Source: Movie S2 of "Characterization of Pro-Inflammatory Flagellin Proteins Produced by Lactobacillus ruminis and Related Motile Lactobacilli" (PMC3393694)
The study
The authors compare human and bovine isolates of the rod-shaped gut bacterium L. ruminis, which can form chains of cells, to study the genetics of flagella and motility in lactobacilli and the response of human gut epithelial cells to flagellin.

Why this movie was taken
It belongs to a test of whether passage through a living gut affects the motility of strain ATCC25644, a human isolate that earlier work recorded as non-motile. According to the text, a rifampicin-resistant derivative was fed to mice, recovered from their faeces on rifampicin plates and regrown in MRS broth. The movie shows live ATCC25644 cells in MRS broth, in a single view, through a phase-contrast microscope with a USB eyepiece camera. There is no fluorescent marker; colour carries no information. No clock, frame interval or scale bar is given. Motility was usually assessed in glass capillaries on a 37 °C stage; whether that applies here is not stated.

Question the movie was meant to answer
Do these recovered bacteria show any movement of their own, and if so, of what kind and in how many cells?

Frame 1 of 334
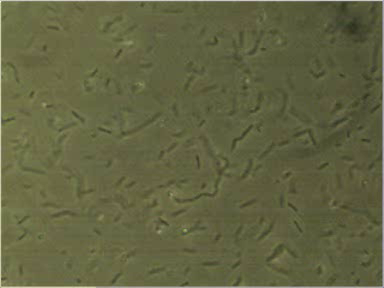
This is a suspension of *Lactobacillus ruminis* ATCC25644, a fermenting gut rod, regrown in MRS broth after passing through mice. Single rods lie among bent pairs and a long, kinked chain near the middle of the field. Such chains form when cells divide but daughter cells stay joined by uncut wall at the septum, and the kinks probably mark those junctions. Phase contrast shows the cell bodies as dark rods; some are sharp and others blurred, so the bacteria probably lie at several depths in liquid, with room to move.

In motile *L. ruminis*, flagella turned by ion-driven motors in the membrane push the cell through the fluid. Flagella are too thin to see here, so only the cells' own movement can reveal working motors. This human isolate was recorded as non-motile although it carries a full set of motility genes (PMC12688256), and the test is whether gut passage left any motile cells, perhaps by switching those genes on or by selecting rare variants.

At this moment the population is mostly dispersed, and its rods point in many directions with no shared alignment to suggest strong flow. One frame cannot show motility. A swimmer would travel persistently along its own path, and a motile cell held at one point would keep turning one way or in a steady rhythm, unlike Brownian jiggling or drift shared with its neighbours.

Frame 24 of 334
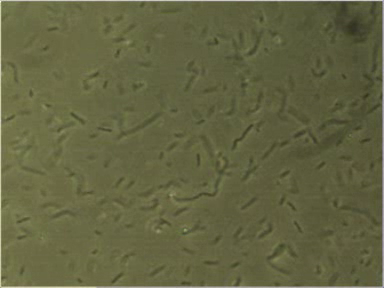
Most of the population is staying put, with no sign yet of flagella-driven travel. The long kinked chain keeps its shape and place, as do the bent pairs beside it, so their septal junctions are holding and no broad current is carrying the field; the first ten frames repeat one still, so only the later ones test this. Such steadiness probably means many cells have settled on or near the glass, which qualifies my earlier idea that they have room to move.

Some smaller rods are less fixed. One upright single rod to the right of the chain tilts while staying close to its neighbour, as thermal collisions with the broth's molecules could make it do. Farther right, an elongated body turns from rising to nearly level and bends at its nearer end, probably a short chain flexing at a junction. A short upright rod just beside it fades between frames 12 and 15, and a bright spot takes its place from frame 16. In phase contrast a cell that tips end-on or leaves the focal plane can turn bright, so it probably tipped or changed depth on the spot and did not swim away.

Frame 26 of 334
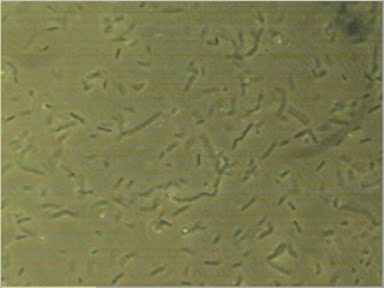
The population still shows no flagella-driven travel. The long kinked chain, the zigzag short chain beside it and the lone upright rod between them hold their places and angles, as expected of cells resting on or near the glass without working motors, or with motors too weak to free them.

The clearest change is in the elongated body to the right, which now slopes slightly the other way and looks straighter because the bent limb at its nearer end has blurred. The limb has probably tipped out of focus; whether it is a joined cell or a neighbour is not settled. The bright spot left by the vanished rod stays beside it. The tilting rod right of the chain also looks less crossed with its partner, and a small cell above the chain fades from dark to pale, probably through a slight change of depth. These are small, local shifts that Brownian motion can explain. Because the whole picture refreshes and brightens at once here, their abruptness cannot be read as cell speed.

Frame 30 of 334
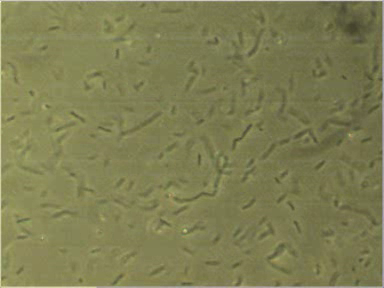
The population is still jostling in place rather than swimming. The long kinked chain, the zigzag chain and the lone upright rod keep their positions and angles, as expected if they rest on or near the glass, while smaller or less firmly held cells tip and bob around them.

Some of these movements reverse, which is informative. The small cell above the long chain that had turned pale is now a dark, nearly upright rod. The blurred limb of the elongated body to the right darkens and meets the rest again, so the bent body re-forms and a joined cell that had tipped out of focus is more likely. Below it, a faint short cell beside a single rod also sharpens. Wandering back and forth in depth fits Brownian motion; a working flagellar motor would be expected to carry a free cell onward, or keep a held one turning.

Left of the long chain, a blurred row of cells now shows a gap. Its members may be loose neighbours, or a joined chain may have tilted partly out of focus; the frames do not show a septum separating.

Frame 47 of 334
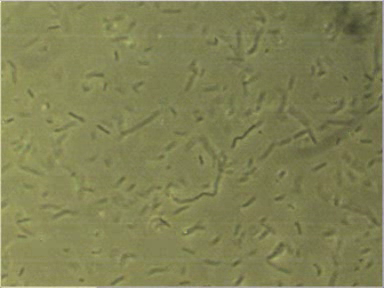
The population still turns and bobs in place, with no cell travelling along a path that would indicate a working flagellar motor. The long kinked chain and most neighbouring rods keep their places, so no shared current is moving the field.

The zigzag chain, however, is less fixed than I said: its upper arm swings to a shallower angle while its lower end stays nearly in place. Its cells remain joined, so it is probably held near that lower end, with thermal motion turning the freer arm or flexing it at a septal junction. The lone upright rod also leans over without leaving its spot.

To the right, one short rod gradually shortens and fades, and the lower member of a nearby pair fades too. Both probably tip or sink out of focus; neither can be traced swimming away. This continues to fit Brownian motion, though a motor too weak to free a stuck cell cannot be excluded.

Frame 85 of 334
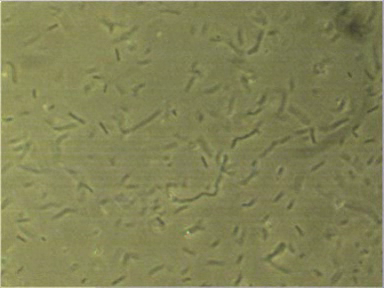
The population still does not travel, but two bodies begin to turn in ways that look less random. The small rod above the long kinked chain turns steadily one way, from leaning through level to upright, nearly half a turn about the same spot. Far to the left of that chain, a jointed pair beside a long blurred body becomes clear from about frame 64, and opens into a hook and straightens again before frame 85. A held cell with a working motor can rotate like this, though so short a stretch could still be thermal.

Elsewhere the changes are milder. The elongated body to the right swings smoothly from nearly level to steep by about frame 72 and then partly back. The zigzag chain's upper arm straightens, then bends to a shallower angle above its held lower end, so flexing at septal junctions is supported. Lower right, the short rod that had faded reopens from a dot, and the rod that had become a bright spot returns as a short dark rod. Both had probably tipped or changed depth without leaving.

A gap opens between the long chain's sharp lower portion and its blurred upper arm, which may have tipped in depth or been an overlapping neighbour.

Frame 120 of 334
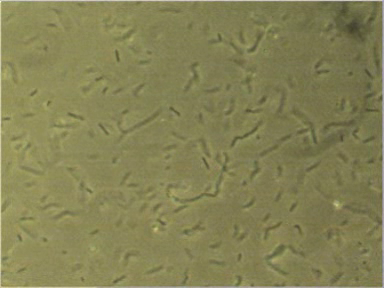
Two small bodies keep turning in a sustained way while their neighbours only flex, so a working motor in a held cell becomes a serious possibility. Far left of the long kinked chain, the jointed pair folds into a hook and straightens over and over, in a cycle of about 14 frames. Brownian bending should have no such rhythm. The small rod above the long chain shrinks to a dot, as a cell seen end-on would, then lengthens and turns through upright to lean the other way, in the same sense as before and on the same spot.

Larger bodies bend at their joints. The zigzag chain's upper arm steepens again above its held lower end, while the longer chain to its right loses its waviness and lies almost straight. Farther right, the elongated body dips below level near frame 107 and starts back, bent while low. Lower down, another bent body comes into focus and rotates. The lone upright rod now leans to line up with a blurred neighbour, but one frame cannot show whether they are joined.

No cell travels, so any motor at work here turns its cell without carrying it away.

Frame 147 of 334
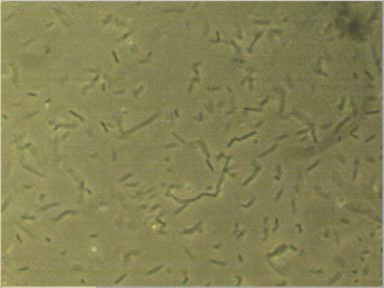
The small rod above the long kinked chain turns on in the same sense, through level and upright to lean again, about 140° more on one spot. The jointed pair far to the left goes through about two more hook-and-straighten cycles at the same pace. A free Brownian cell would turn back about as often as forward, so motors turning held cells are now more likely than thermal motion for these two. To the right, the elongated body is steepest again near frame 145, about 73 frames after its last steep point. That regularity may mean a bent chain turning about its own length, though two cycles prove little.

Other changes are ordinary. The zigzag chain's arm drops to a shallower angle. The long chain's own upper end straightens, while its former blurred arm now lies end to end with the leaning rod, so that arm was probably a neighbour. At the long chain's left end, a separate rod below it swings until its tip touches the chain, making a fork by contact. Lower right, the bent body becomes two upright rods side by side; division is not shown.

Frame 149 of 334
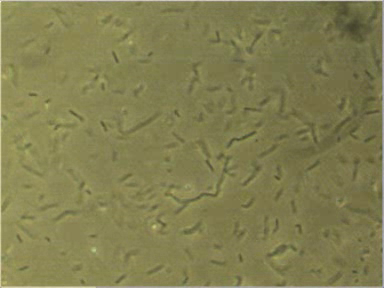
The population keeps its behaviour over these two steps: no cell advances as a swimmer would, while the small rod above the long kinked chain turns a little farther the same way, and the upper cell of the jointed pair far to the left tilts on its joint. The long chain keeps its bends, the zigzag chain keeps its shallow upper arm, and the leaning rod stays end to end with its blurred neighbour, so there is no sign of joined cells coming apart. The two upright rods that emerged from the bent body also remain side by side, which does not settle whether they are a folded pair or separate cells.

The blurred cells left of the long chain change slightly, but many such shifts appear together as the whole picture refreshes, so they are not reliable evidence of movement. So short an interval adds little to either side.

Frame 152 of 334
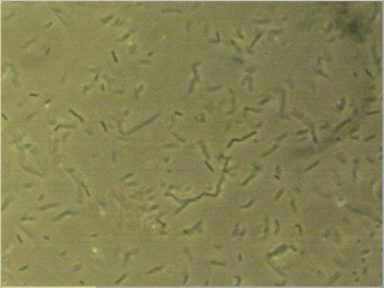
The two turning bodies move on while most of the population holds still. Far left of the long kinked chain, the upper cell of the jointed pair swings from rising through level until it lines up with its partner as one straight rod, roughly a right angle in three frames and far faster than any neighbour. It is the straightening phase of a cycle this pair has repeated for many frames, so a motor turning one cell about a flexible joint is a better reading than thermal bending. The small rod above the long chain swings from steep to nearly level around the same spot, continuing its one-way turn.

To the right, a short cell beside the elongated body goes from upright to a compact dot, probably tipping through an end-on view. The long kinked chain, the zigzag chain and the elongated body barely change. Greater drag on long bodies, or firmer attachment, would hold them steady. No cell swims.

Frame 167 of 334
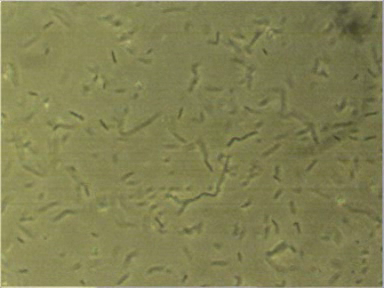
The jointed pair far left of the long kinked chain goes through one more cycle, opening into a hook and closing again, and the small rod above the long chain turns on from nearly level to steep in the same sense as before. Both stay on their spots. Steady turning without travel is what motors in held cells would give, and it is hard to get from Brownian motion, which has no preferred direction.

The elongated body to the right comes down smoothly from steep to nearly level, as it did after its last steep phase, so its swing is rhythmic as well as reversing. It could be a bent chain turning about its length, or a loosely held chain swung by thermal motion.

Just below it, the compact dot opens into an oblique rod, as expected of a cell tipping from end-on. Toward the upper right, a dark rod opens from a faint dot and stays put, so it probably tipped or entered focus rather than swimming in. The leaning rod and its blurred neighbour look like one continuous bent body, strengthening the case that they are joined. The rod touching the long chain's left end steepens, while the chain keeps its shape.

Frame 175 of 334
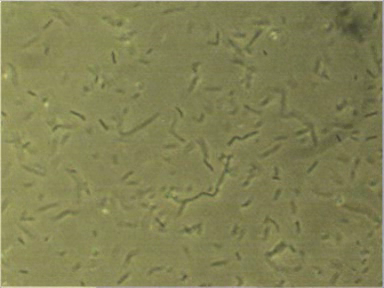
The small rod above the long kinked chain turns steadily through upright to lean the opposite way, about 50° in eight frames with its centre barely shifting. This extends a turn in one sense that has now lasted about 80 frames since the rod was last seen end-on, so a motor turning a held cell explains it better than thermal kicks. A faint bent segment comes into view between it and the rod below, so it could be the end of a jointed chain whose middle had been out of focus, although chance alignment remains possible. Far to the left, the jointed pair bends and straightens again.

Other bodies merely flex. Lower right of the long chain, a hooked pair gradually loses its side arm and becomes nearly straight, while the curved rod beside it meets its blurred neighbour in an arch. Above them, the lower cell of an L-shaped pair swings from oblique to level beneath its partner. These changes suggest thermal bending at septal junctions or tipping in depth. The long kinked and zigzag chains largely hold their shapes, so no broad flow explains these separate turns.

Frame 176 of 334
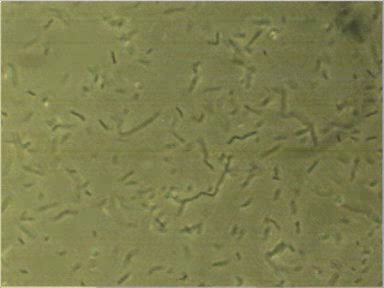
The bacteria do not visibly change their behaviour in this single step: the long kinked chain, the zigzag chain and the L-shaped pair keep their places and shapes, and no cell advances as a swimmer with working flagellar motors would. The short dark rod far to the right looks a little more upright without leaving its spot, and the blurred cells right of the long chain look more like one oblique body. Slight thermal turning or tipping in depth could do this, but the whole picture refreshes at once here, so neither is firm evidence of movement.

One earlier reading weakens. The faint bent segment that seemed to link the small rod above the long chain to the rod below is no longer distinguishable, while both rods remain. My suggestion of a jointed chain is therefore less secure: a middle cell may have slipped out of focus again, or the link may never have been a cell. Nothing shows a septum parting.

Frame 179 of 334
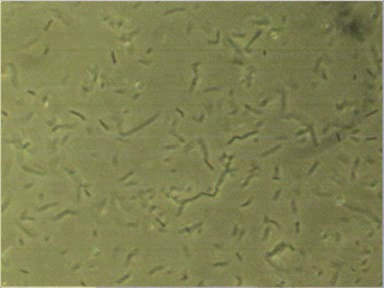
No cell advances as a swimmer would, but the small rod above the long kinked chain turns about 10° farther in its usual sense, and the jointed pair far to the left passes through another part of its cycle. So short a stretch tests neither on its own; both continue turns already seen.

In the blurred row left of the long chain, a faint upright rod stands out beside a darker oblique one, and by the end the two meet like an inverted V. The upright rod probably tips into focus; whether they are septum-linked sisters or just neighbours is not resolved. The long kinked chain, the zigzag chain and the L-shaped pair hold their shapes, so no shared flow accounts for these local changes.

A faint bent segment can again be made out above the rod just up and left of the long chain. Its apparent loss in the last note was therefore not good evidence against a jointed chain, although the link remains uncertain.

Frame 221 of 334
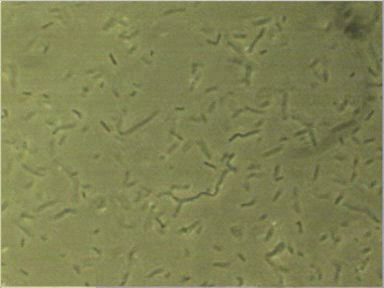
Over this longer stretch the jointed pair far left of the long kinked chain keeps its rhythm of about 14 frames per cycle, about three more turns, its upper cell sweeping from side to side of the joint. No neighbour shares that beat, so neither flow nor thermal motion explains it well; a motor in this pair is the best reading, though no flagellum can be seen. The small rod above the long chain turns on through level until it shrinks to a dot near frame 208, then reappears leaning and comes back to level. Tipping through an end-on view hides the sense of that last step, so it is not a clear reversal.

To the right, the elongated body dips again near frame 190 and is raised by about frame 220, a third similar swing. The leaning rod swings from steep to nearly level early on, opening a gap from its blurred neighbour, so their link is less secure. At the fork, the touching rod keeps contact, while the chain's own end beyond it sharpens into focus. Rods that divide end to end should not branch, so contact still fits. The zigzag chain barely changes.

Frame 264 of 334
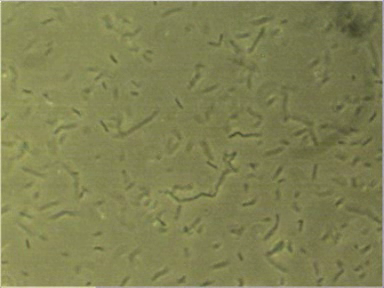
The jointed pair far left of the long kinked chain goes on cycling about every 14 frames, one cell swinging round the joint, with no travel. The small rod above the long chain rises a little, nearly vanishes near frame 240 as if end-on, then lengthens again and from about frame 258 turns the opposite way to become steep. Flagellar motors can reverse, but a cell tipping through an end-on view can also seem to change sense. The turn is again smooth rather than jittery.

The elongated body far right swings from rising, through level, to slightly falling, and its outline then breaks up, probably as parts leave the focal plane.

At the fork, a gap opens between the long chain and the rod touching it, which supports contact rather than a branch. The leaning rod above swings back toward its blurred neighbour and nearly closes their gap, so a link between those two is plausible again but unproven. Lower right, a short rod extends into a curved body, faster than growth would plausibly allow; a joined cell probably tips into focus. The zigzag chain's arm merely flattens.

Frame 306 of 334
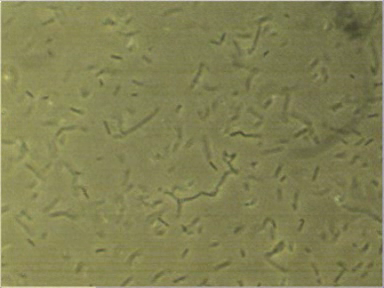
None of the bacteria travels, but the two turning bodies keep going. Far left of the long kinked chain, the jointed pair repeats its bend-and-straighten cycle about three more times. The small rod above the long chain turns smoothly through upright to a shallow slope, in the sense it took up at the end of the last stretch, shrinks to a bright spot near frame 297 and comes back steep. Long smooth turns in one sense, broken only at end-on views, still favour a motor in a held cell.

The curved body to the lower right folds progressively into a hairpin, its upper end bending over before the longer arm fades. It is probably a short chain hinging at a septal junction while tipping in depth, as thermal motion could make it do.

The leaning rod steepens until it lies end to end with its blurred neighbour again, so a flexible septal link is more likely, though unproven. The rod at the fork closes its gap early and stays in contact, making a Y. A cell at the far right turns from dark to bright on its spot, probably by changing depth. The zigzag chain stays put, arguing against flow.

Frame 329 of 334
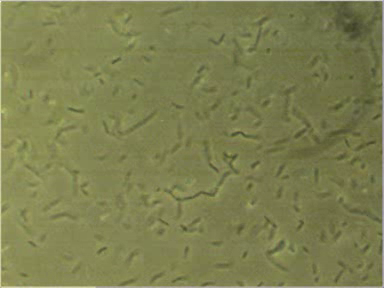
The jointed pair far left of the long kinked chain still opens and closes at its steady pace, and the small rod above the long chain swings from near upright through level to a slight fall, in the same sense as in the last stretch and barely leaving its spot. Neither travels, so these remain turning cells, not swimmers.

The elongated body far right undoes its last swing, turning from falling through level to rising and then holding there. Just beyond it, two short oblique rods gradually flatten until they lie almost end to end; they may be a septum-linked pair or neighbours that have aligned. The hairpin to the lower right opens again, as a flexible joint moved by thermal motion would allow.

At the long chain's left end, the lower rod of the Y blurs while the chain stays sharp, which favours a touching neighbour over a branch. The leaning rod stays aligned with its blurred partner. For most of these cells Brownian motion and tipping are enough; for the pair and the small rod they are not a good fit.

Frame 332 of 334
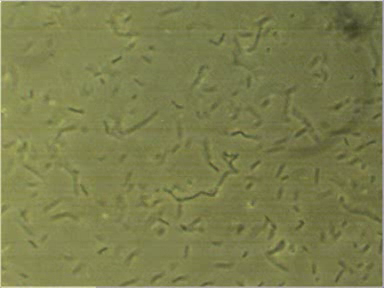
The jointed pair far left of the long kinked chain snaps from an open hook to one straight, oblique rod, another step in the cycle it has repeated through much of the movie. Its two cells stay joined at a flexible junction, and one of them probably turns under its own motor. The small rod above the long chain tips to a steeper fall, continuing its turn around nearly the same spot. To the right, a faint short cell above the elongated body fades to a smudge, probably by changing depth.

The whole picture refreshes here, so the suddenness of any one change is not a measure of speed; the pair's rhythm rests on many earlier cycles. The long kinked chain, the zigzag chain and the far-right pair hold their places, so no current is carrying the field, and no cell moves off along a path.

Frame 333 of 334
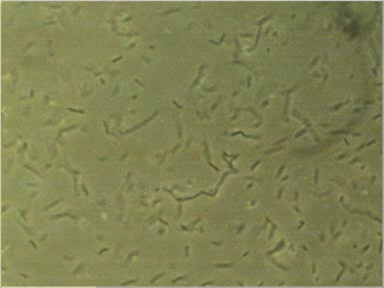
The bacteria do not visibly change their behaviour in this single step. The long kinked chain, the elongated body to its right and the scattered single rods keep their places, so no current is carrying them and none swims. A few blurred cells lower right look slightly fainter, but the whole picture refreshes at once here, so this is not evidence of movement.

With the movie almost over, two kinds of movement can be told apart. Most cells turn, bend or shift in depth a little, back and forth, as Brownian motion would produce. The jointed pair far left has kept a steady rhythm, and the small rod above the long chain has made long turns in one sense, which Brownian motion does not readily give. That is probably motor-driven turning of held cells, a partial motility without swimming. One field cannot rule out rare swimmers elsewhere, and nothing here shows the flagella themselves.

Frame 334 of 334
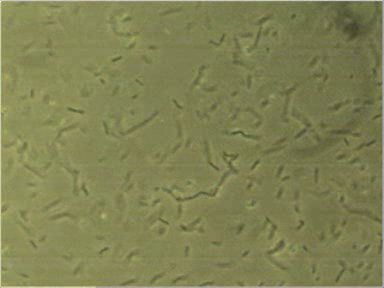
The bacteria do not visibly change their behaviour in this last step: the long kinked chain, the zigzag chain and the elongated body to the right keep their places and bends, and no cell advances as a swimmer would. Right of the long chain, the lower cell of a faint end-to-end pair looks slightly more upright, nearer its partner's line, but the whole picture refreshes at once here, so so small a shift is not firm evidence of movement.

The movie ends with no swimmer identified. Brownian motion and tipping are enough for most of these mouse-passaged cells, but not for the rhythmic pair far to the left, and probably not for the small rod above the long chain. With no clock or scale, their speed cannot be given in turns per second. Whether these cells carry flagella would need electron microscopy or flagellin detection, and a motor inhibitor would show whether their turning is powered.

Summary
*Lactobacillus ruminis* rods divide by building a septum, and sisters stay joined where its wall is not cut, giving the single rods, pairs and chains present at frame 1. In motile strains, membrane motors turn flagella and drive cells along persistent paths. Here no followed cell swims, but a few turn on the spot in ways that most of their neighbours do not.

Far left of the long kinked chain, a jointed pair, clear from about frame 64, folds into a hook and straightens in a cycle of about 14 frames to the end. The small rod above the long chain turns about 560° in one sense between frames 93 and 206, then the other way after about frame 258. The elongated body to the right swings smoothly, steepest near frames 72, 145 and 226. Most other cells flex, tip or change depth: the zigzag chain's arm slowly flattens, and a free rod touches the long chain's left end at about frame 147 to make a fork. No septum is shown parting, and steady neighbours argue against flow.

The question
Yes, in a few cells, but it is turning and not swimming. The jointed pair is the clearest case: no other site in the field has its beat, and thermal motion has no such rhythm. The small rod is a strong second, because a Brownian rod should step back about as often as forward. The elongated body is only suggestive. That is one or two bodies, perhaps three, among roughly 200. A paper that cites this study says it found partial motility (tumbling) after passage through the mouse gut (PMC12688256), which fits.

The swimmer count is zero. In the study's movie of the motile bovine strain, cells and chains travel across the field; no cell here keeps such a path. A rod that seemed to vanish around frame 14 became a bright spot in place and later returned. Without an unpassaged or killed control, clock or scale, the movie cannot show that gut passage caused the turning, that flagella are present, or that rare swimmers are absent. A very local flow could also turn the small rod.

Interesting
1. One cell of the jointed pair swings round its partner while both stay put. A motor acting across a partly cut, flexible septum, or a cell tethered by a flagellum, could do this. I am sure of the rhythm but not its cause; a motor inhibitor, killed cells and a flagellin stain would test it.

2. Why so few cells? In later work on this strain, losing the regulator FpsR switched cells from pili to flagella and motility, and weakened adhesion (PMC12688256). Rare variants of that kind after gut passage are possible but a guess. Sequencing *fpsR* in single colonies, and staining flagella and pili in the same cells, could test it.

3. Single rods and long chains coexist, so cells may differ in septum-cutting enzymes. In *Bacillus subtilis*, sigma factor D drives both flagellar and autolysin genes, and motile cells are separate while sessile ones chain (PMC13277317). Any similar link here is speculative. Chain lengths and autolysin and flagellin expression could be compared with a motile isolate.

